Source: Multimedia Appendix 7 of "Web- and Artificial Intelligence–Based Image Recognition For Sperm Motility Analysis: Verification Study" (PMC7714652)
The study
The authors test a smartphone-based home sperm test (Bemaner), in which users film their own semen and an image recognition algorithm in the cloud computes total sperm concentration, motile sperm concentration and motility percentage. They compare these values with grades (0 to 5) given to 47 deidentified videos by a male-fertility expert.

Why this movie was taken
It is one of six example clips, one for each expert grade. Human semen, left 30 minutes to liquefy, is held between two biochip cups in a space 10 µm deep, designed to hold a single layer of sperm, and filmed by a phone through a microscope module. No stain or fluorescent marker is mentioned. There is one panel: a bright, round field on a dark background. The donor is unknown. The file has 345 frames; the frame interval and scale are not given, and no clock or scale bar is visible in the frames supplied.

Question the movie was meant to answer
How many of the sperm move, and how much of the field of vision do the moving sperm occupy?

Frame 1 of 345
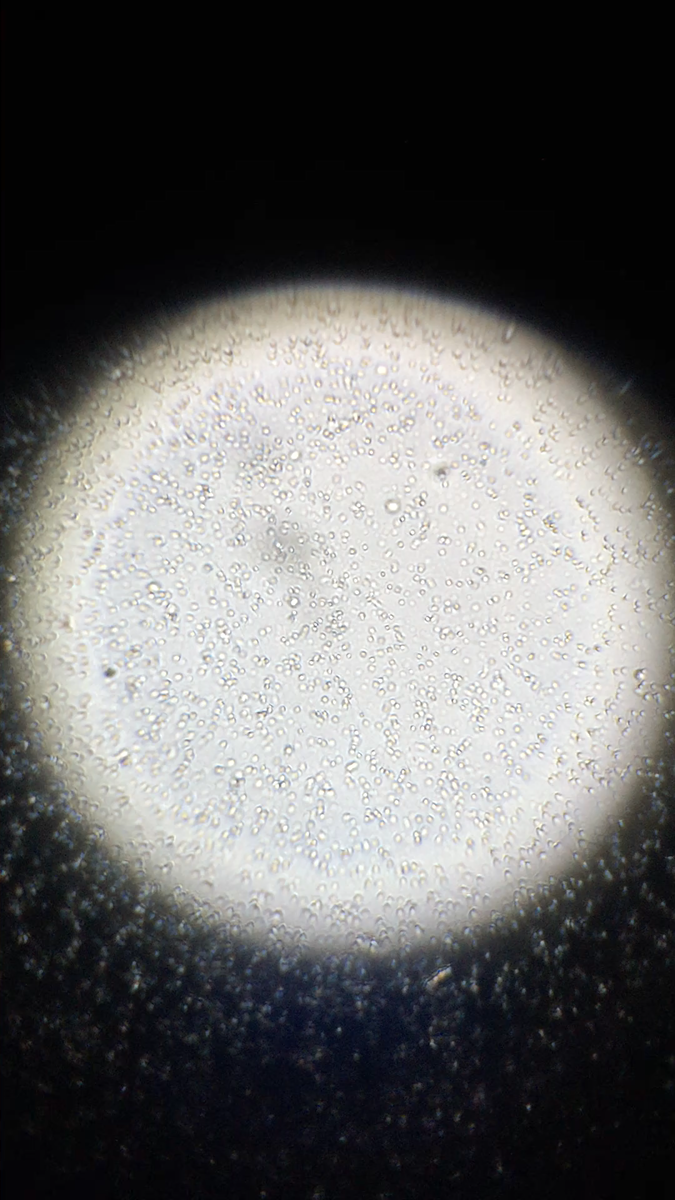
These are human sperm in liquefied semen, each a compact head of packed DNA, a midpiece wrapped in mitochondria, and a long flagellum. Normally, dynein motors along the flagellar axoneme burn ATP, supplied by glycolysis and mitochondrial respiration, to slide microtubule doublets and send bends down the tail, which push the cell forward. In semen, ejaculated sperm have already gained this ability in the epididymis and switch it on through bicarbonate, cAMP and calcium signalling. Liquefaction matters because prostate proteases, chiefly PSA, cut the semenogelin gel that would otherwise trap the cells. The 10 µm chamber then confines them to roughly one layer, so swimming becomes sideways displacement that a camera can follow.

The sample here is crowded: many hundreds of small refractile bodies, most probably sperm heads, fill the field fairly evenly, and more scatter light beyond its lit edge. They lie mostly singly or in close pairs and small groups, with no large clumps, so there is no sign of extensive agglutination or of unliquefied gel. A few larger round bodies could be immature germ cells, leukocytes or droplets. Flagella are too thin to resolve here, and one frame cannot separate swimming from immotile or dead sperm; that needs the coming frames.

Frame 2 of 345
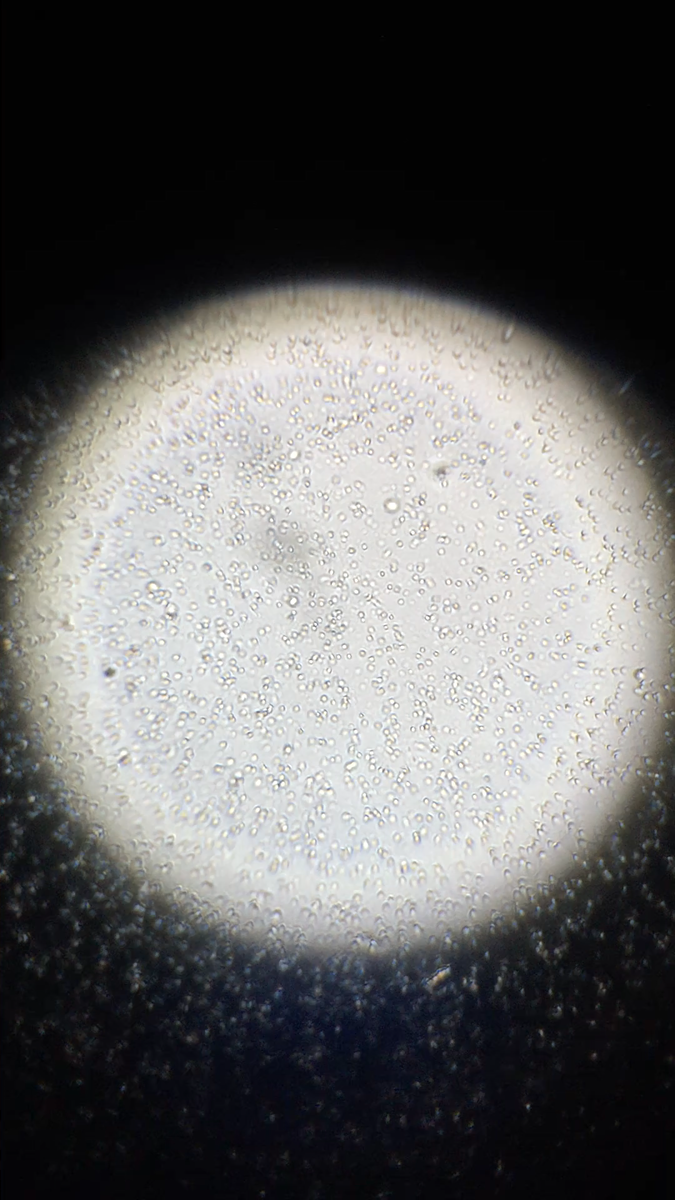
The sperm population holds essentially the same arrangement over this single frame step. Isolated heads, close pairs and short chains can be matched one for one with the previous frame, and the large round cell or droplet stays put. A few small heads among the matched ones differ slightly in position or outline, but by no more than the flicker between frames, so I would not count them as swimming.

This does not mean the axonemes are idle. Progressive human sperm typically swim at about 25 to 50 µm per second, so if the phone recorded near 30 frames per second (a guess), each would advance only 1 to 2 µm, less than half a head length. What the match does exclude is fast bulk flow. A slow current of a tenth of a head length per frame would be just as invisible as moderate swimming, and it would carry dead sperm too. Displacement of individual cells over later frames can therefore be attributed to flagellar beating only where it differs from that of the neighbouring cells.

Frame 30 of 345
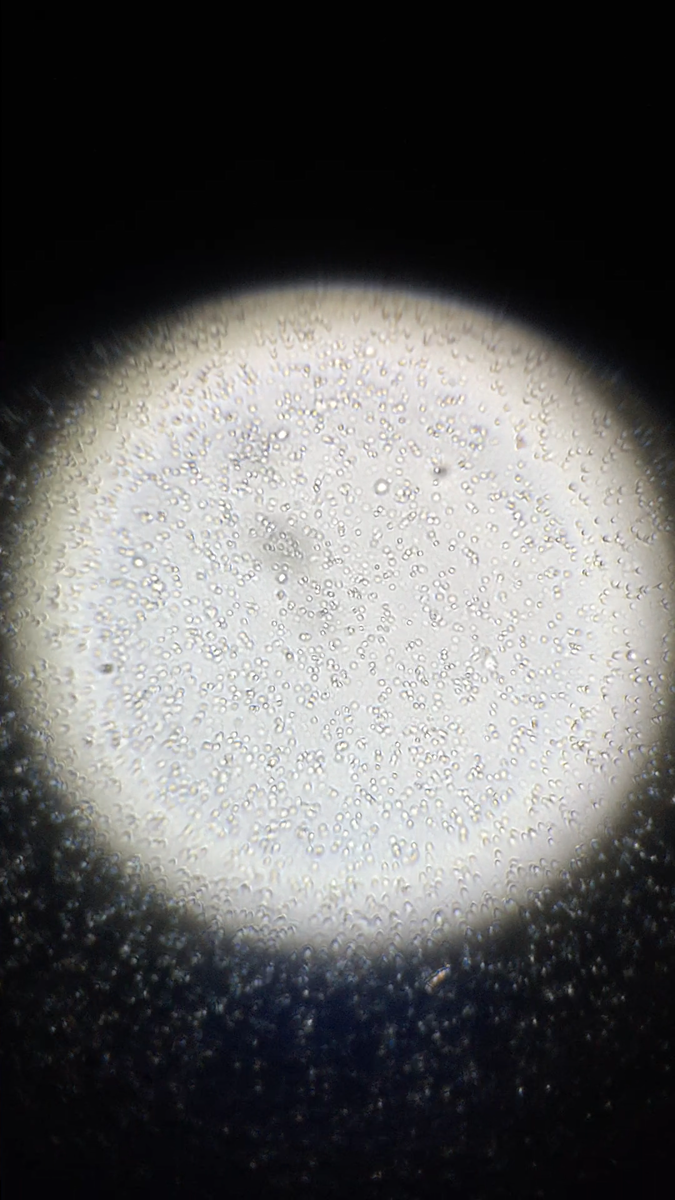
The suspended cells are being carried along together, mostly by passive transport rather than by their own flagella. The large round cells or droplets, which have no tail, move steadily in one direction by about three sperm-head lengths. Most heads across the field take nearly the same step, while two dark spots and a particle outside the lit area hardly move. The drift probably reflects residual flow between the cups, though the chip sliding under fixed optics would look similar if the stationary marks lie on the lens.

Motility must therefore be judged as movement relative to the drifting neighbours, and by that test some sperm are swimming. A minority of heads leave the pairs and chains around them along smooth paths, and some make net headway against the current, which neither flow nor a sliding chip can do to a passive cell. Only flagellar thrust explains them. They gain about a sixth of a head length per frame on the fluid, or roughly 25 µm per second at 30 frames per second (still a guess), an ordinary progressive speed. Crowding hides many others, so the motile fraction remains open.

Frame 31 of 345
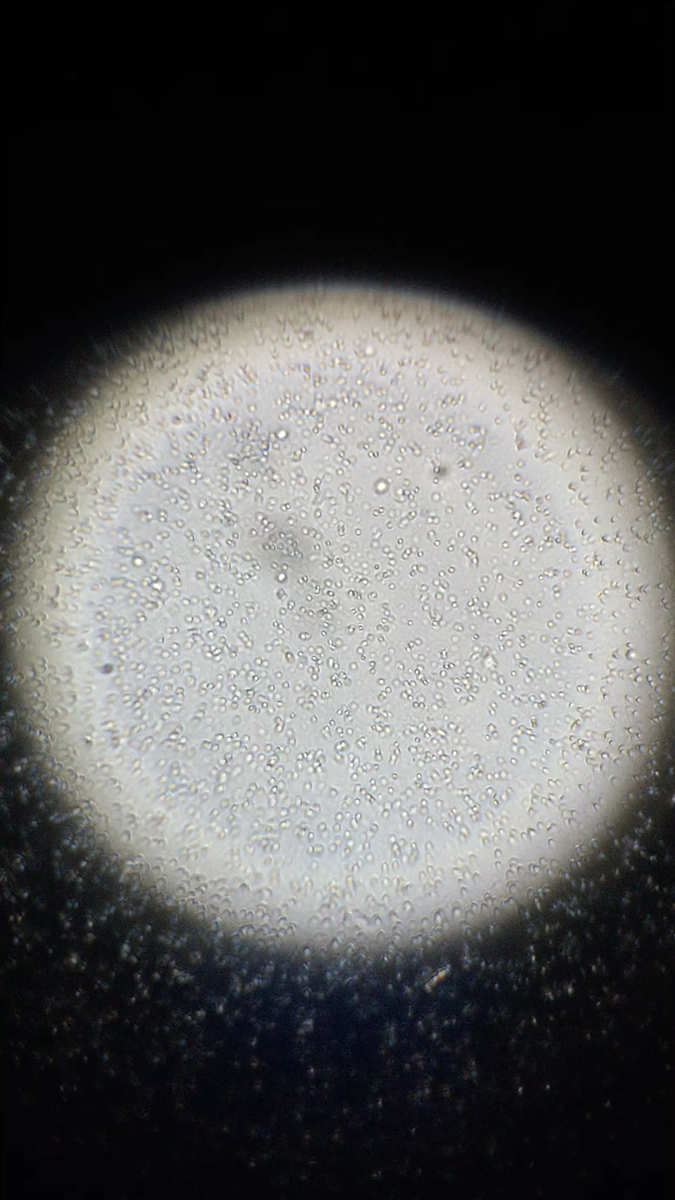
The sperm population changes very little over this single step. Heads, close pairs and short chains keep their arrangement, and the large tailless cells or droplets move at most a small fraction of a head length. That fits a slow drift: about three head lengths spread over the previous 28 frames is only about a tenth of a head length per frame. The fluid therefore carries the cells gradually, with no sudden surge here.

Against this background, no head clearly leaves its neighbours. Small differences in outline and brightness accompany a slight dimming of the whole field, so they cannot be read as flagellar beating. If filming was near 30 frames per second (still a guess), even a normal progressive swimmer would gain less than half a head length on its neighbours, so slow swimmers and cells twitching in place would easily be missed. The step neither confirms swimming nor shows the cells to be immotile.

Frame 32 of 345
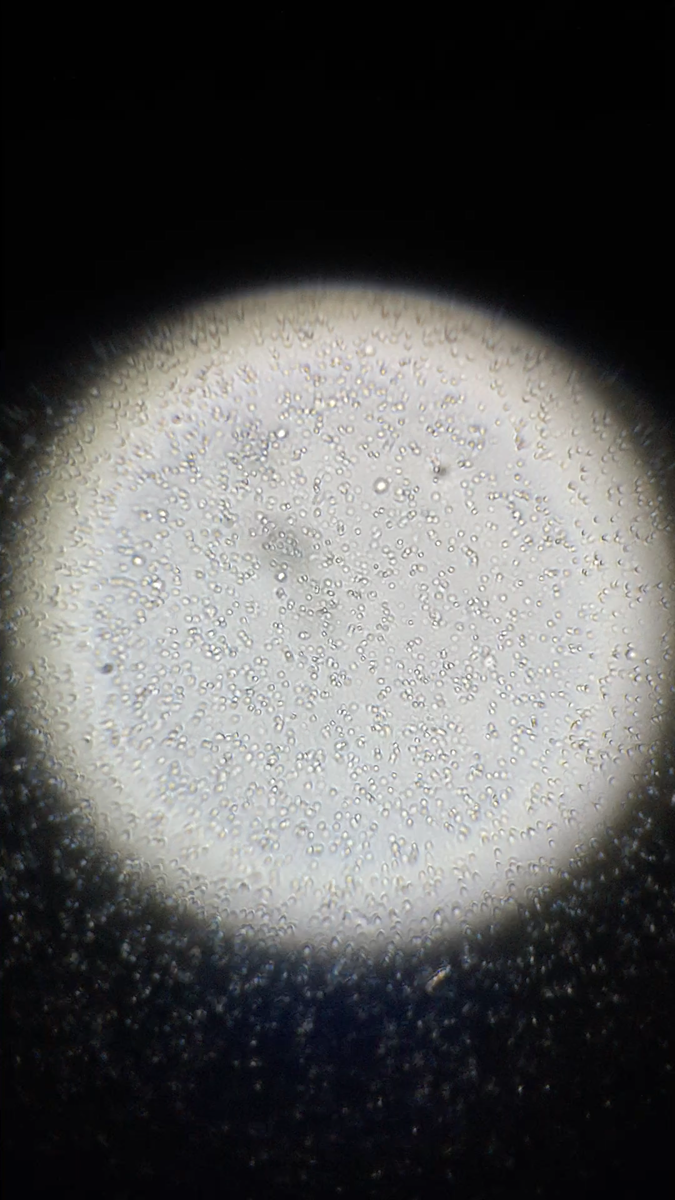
The sperm population keeps its arrangement over this step, and no cell can be shown to swim. In the close view, the large tailless cells or droplets stay in place to within a small fraction of a head length, and the single heads, pairs and short chains around them match almost one for one. Passive drift therefore contributes almost nothing over one frame.

Many heads have slightly crisper rims. Human sperm heads are flattened, so a swimming cell that rolls can alternately brighten and dim, but here the sharpening is shared by neighbours and by the tailless bodies, which points to focus or video compression rather than to beating flagella. Two consecutive single-frame steps without a clear outlier argue against many very fast swimmers only if the frames are widely spaced in time; at ordinary video rates, active axonemes would still go unseen. The motile fraction stays open.

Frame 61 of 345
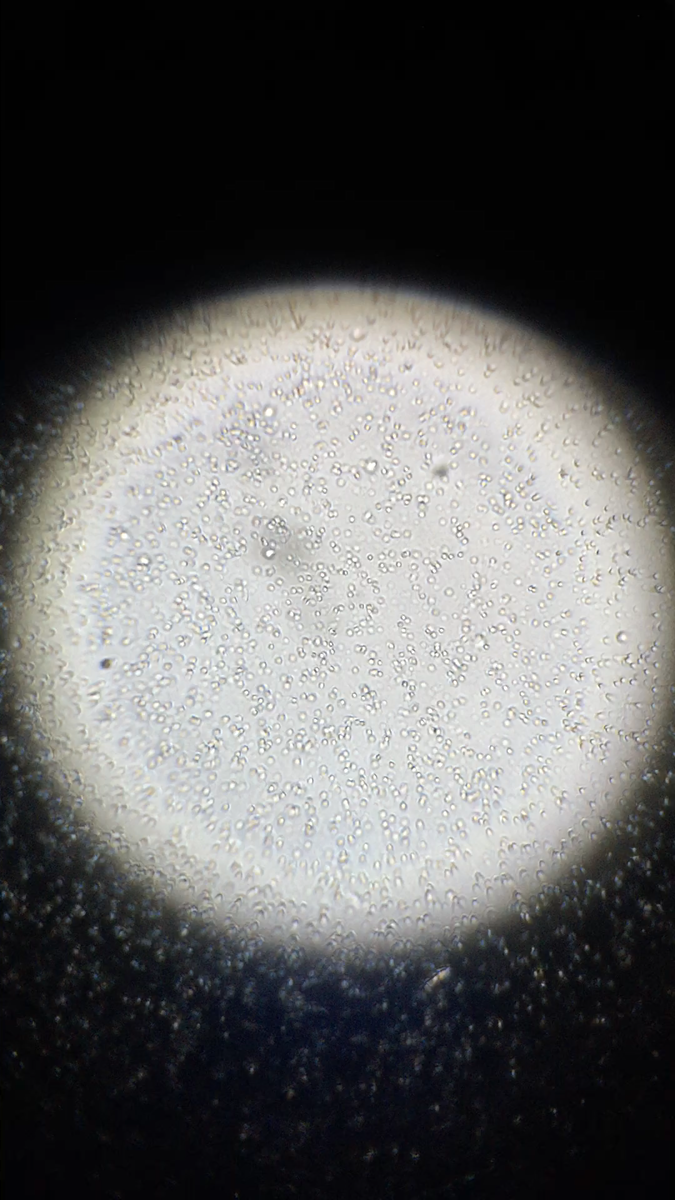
The suspension keeps drifting, so passive transport still accounts for most of the displacement. The large tailless cells or droplets move in the same direction as before by just over three head lengths, in even increments, while the dark spots and the particle outside the lit area barely shift. The pace is only slightly lower than in the earlier 28-frame interval. A pressure difference left from loading, evaporation at the chamber edge or slow chip movement are all possible.

With that common step removed, most heads keep their places around the tailless bodies, while a minority travel on their own, as flagellar propulsion would make them. Of the heads that can be followed for a dozen frames, about one in twenty clearly outpaces any local difference in drift. Most of these point against the current, and some gain ground upstream. In other work human sperm near a surface turn upstream in shear flow, because the flow gradient swings the cell round (PMC4031982). That response, rheotaxis, is a likely reason for the shared heading. Fast, pale or crossing heads are lost in the crowd, so the true fraction of swimmers must be higher.

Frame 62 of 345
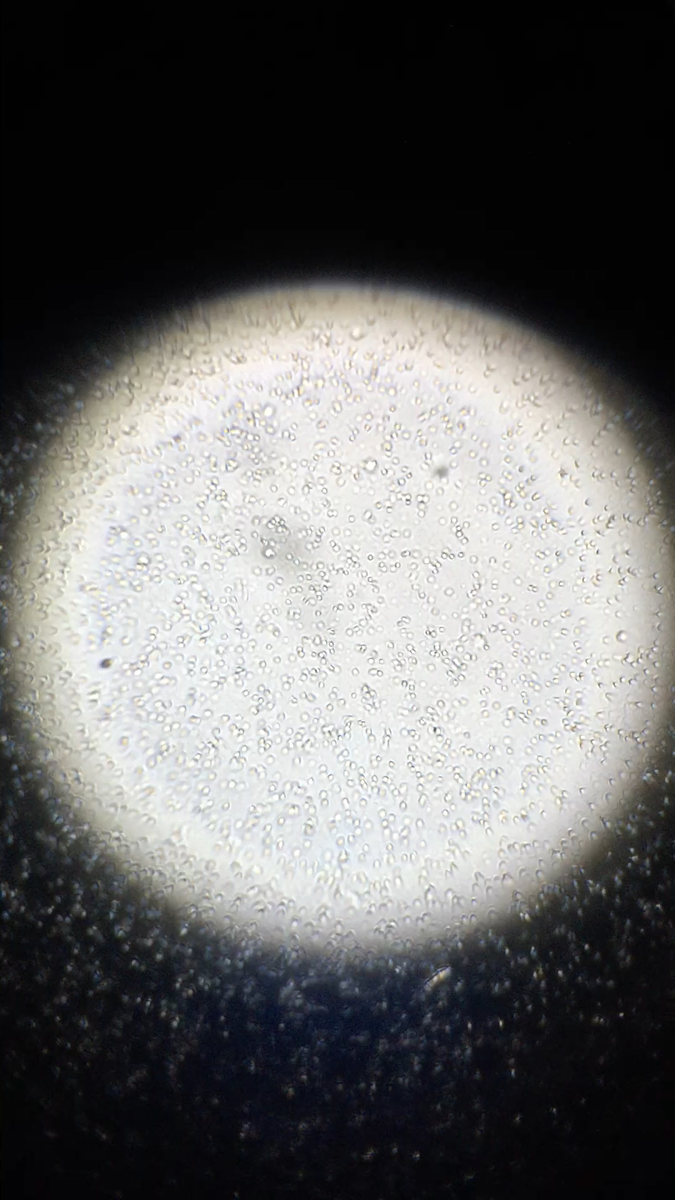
The sperm population barely changes over this single step, and no cell clearly swims away from its neighbours. The large tailless cells or droplets, the small cluster of bodies near one of them, and most single heads, pairs and short chains keep their positions to within a small fraction of a head length. The shared drift is too slow to register here. The whole field brightens at once, so the paler, softer head outlines reflect camera exposure rather than cells rolling or beating.

The rearrangement among small heads by frame 61 was therefore probably built up from many small displacements, as steady flagellar propulsion would produce, rather than from sudden jumps. A human sperm head is about 5 µm long, so at 30 frames per second (still a guess) a full head length per frame would mean about 150 µm per second, faster than sperm usually swim. The stillness here leaves the motile fraction open.

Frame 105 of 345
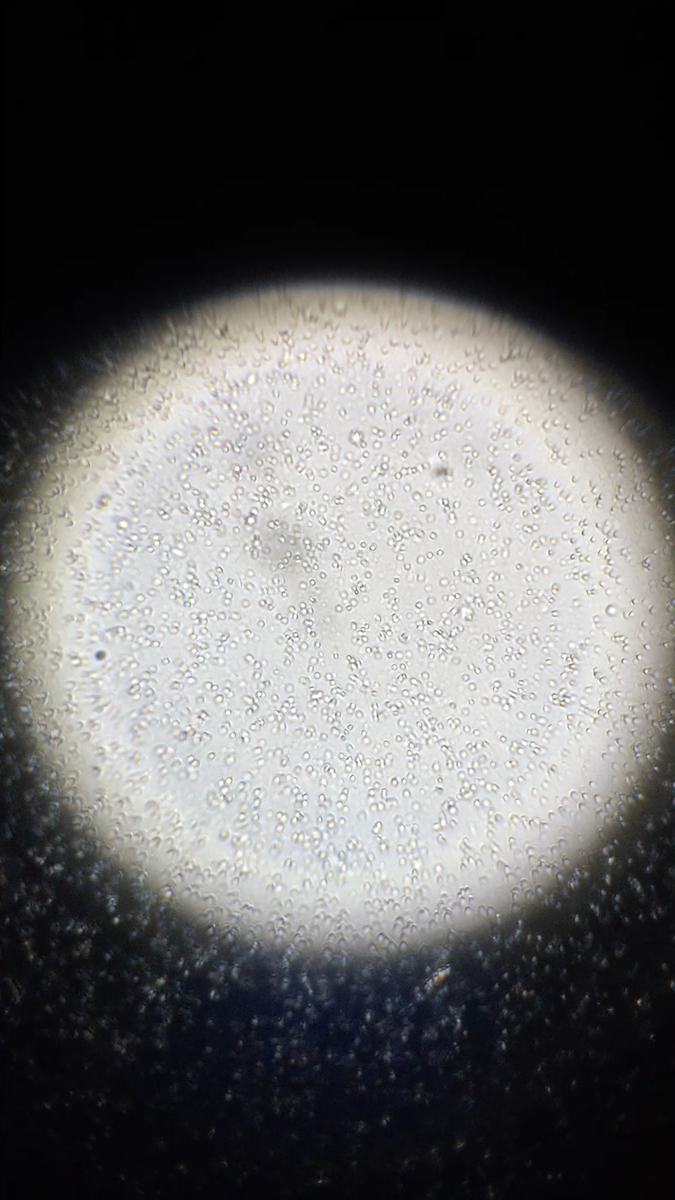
The fluid keeps carrying the suspended cells, slightly more slowly than at first, while a minority of sperm swim through it. The large tailless cells or droplets advance between four and five head lengths in even increments and keep their spacing. One dark particle near the field edge creeps the same general way at under a third of that rate, while the other dark spot stays fixed. I earlier grouped both as nearly stationary, but the creeping one is probably in the sample, dragging along a cup surface. Unequal movement favours real flow over simple sliding of the chip.

Around the evenly spaced tailless bodies most heads are simply carried, but some thread past them on paths of their own, largely against the current. At 30 frames per second (still a guess), drift would be roughly 15 µm per second. The swimmers exceed that relative to the fluid, so the ones facing upstream still creep forward. The beating axoneme is therefore visible here as headway against flow. Crowding still prevents secure matching of every cell, so the motile fraction remains unmeasured.

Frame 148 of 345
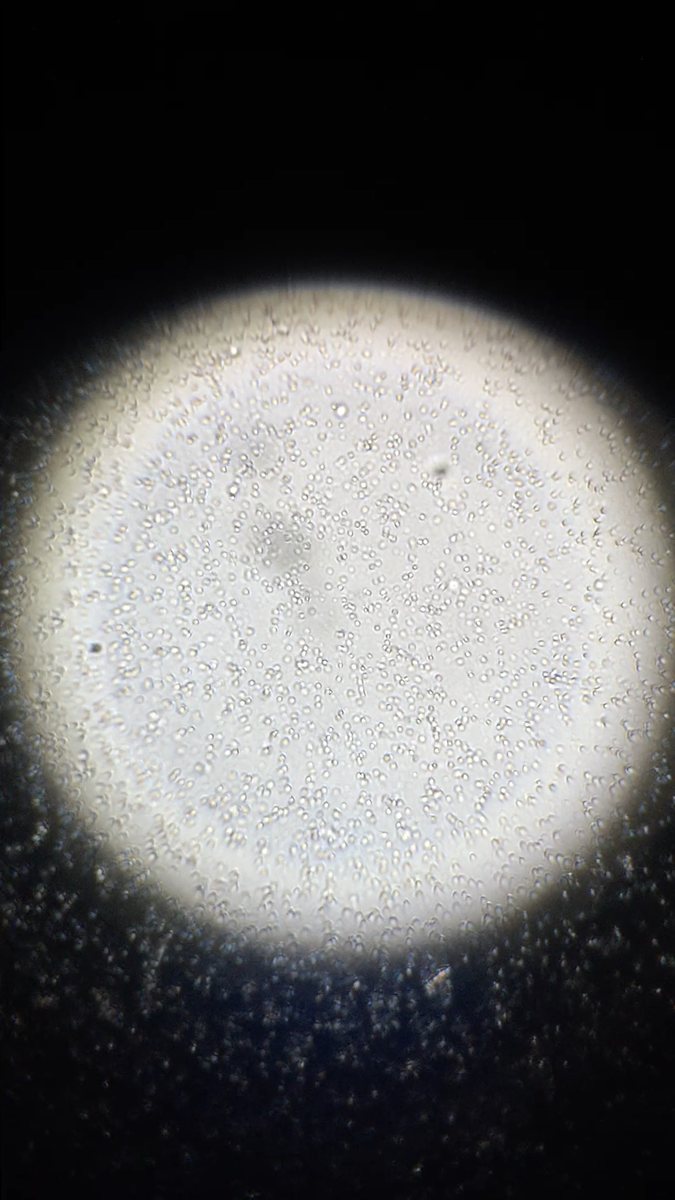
Some sperm are swimming through a suspension that is otherwise carried along. The large tailless cells or droplets move between four and five head lengths in the same direction as before, keeping their spacing almost unchanged, so they mark the fluid's motion. The dark particle near the field edge moves only about a quarter as far, as expected if it drags against a cup surface, where fluid slows to rest.

The small heads are a mixture. Beside one round tailless body, several neighbours, including a pair and a pale rod-like cell, hold their places throughout. A head that was crowded against the body pulls away over about ten frames, passes the pair and goes on upstream, and other heads slip by on the far side. Cells at different depths could drift at different speeds, but not against the flow, so sustained flagellar beating, probably fuelled partly by glycolysis of seminal fructose, is the cause. No new clumps form, so agglutination still does not appear to be restraining the cells.

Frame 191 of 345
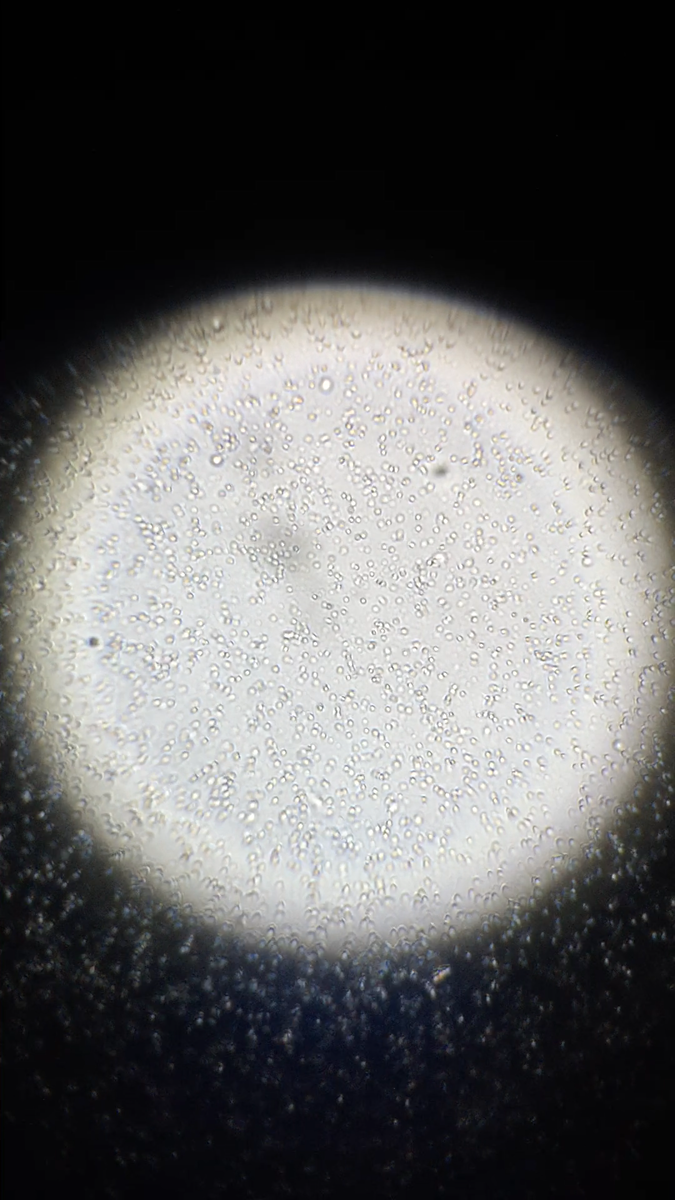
Some sperm continue to swim within a current that is slowly weakening. The tailless cells or droplets advance a little over four head lengths in small, even increments with nearly constant spacing, while the particle dragging near the field edge covers only about a fifth of that. The flow over the same part of the field is now more than a tenth slower than at the start, as a pressure difference left from loading would become while it evens out.

One small, tight group near the opposite edge rides the current as a unit, as dead, immotile or stuck cells would. Most single heads do the same: they keep their places relative to the fluid for many frames. Between them a minority move independently, still mostly against the current. That contrast shows a mixture of swimming and passively carried sperm. A tail of heads merely lags the flow, and these could be near-wall or dragging cells rather than swimmers, which is one reason no simple motile count is possible. There is no obvious spread of clumping or widespread slowing that would suggest the cells are running out of ATP.

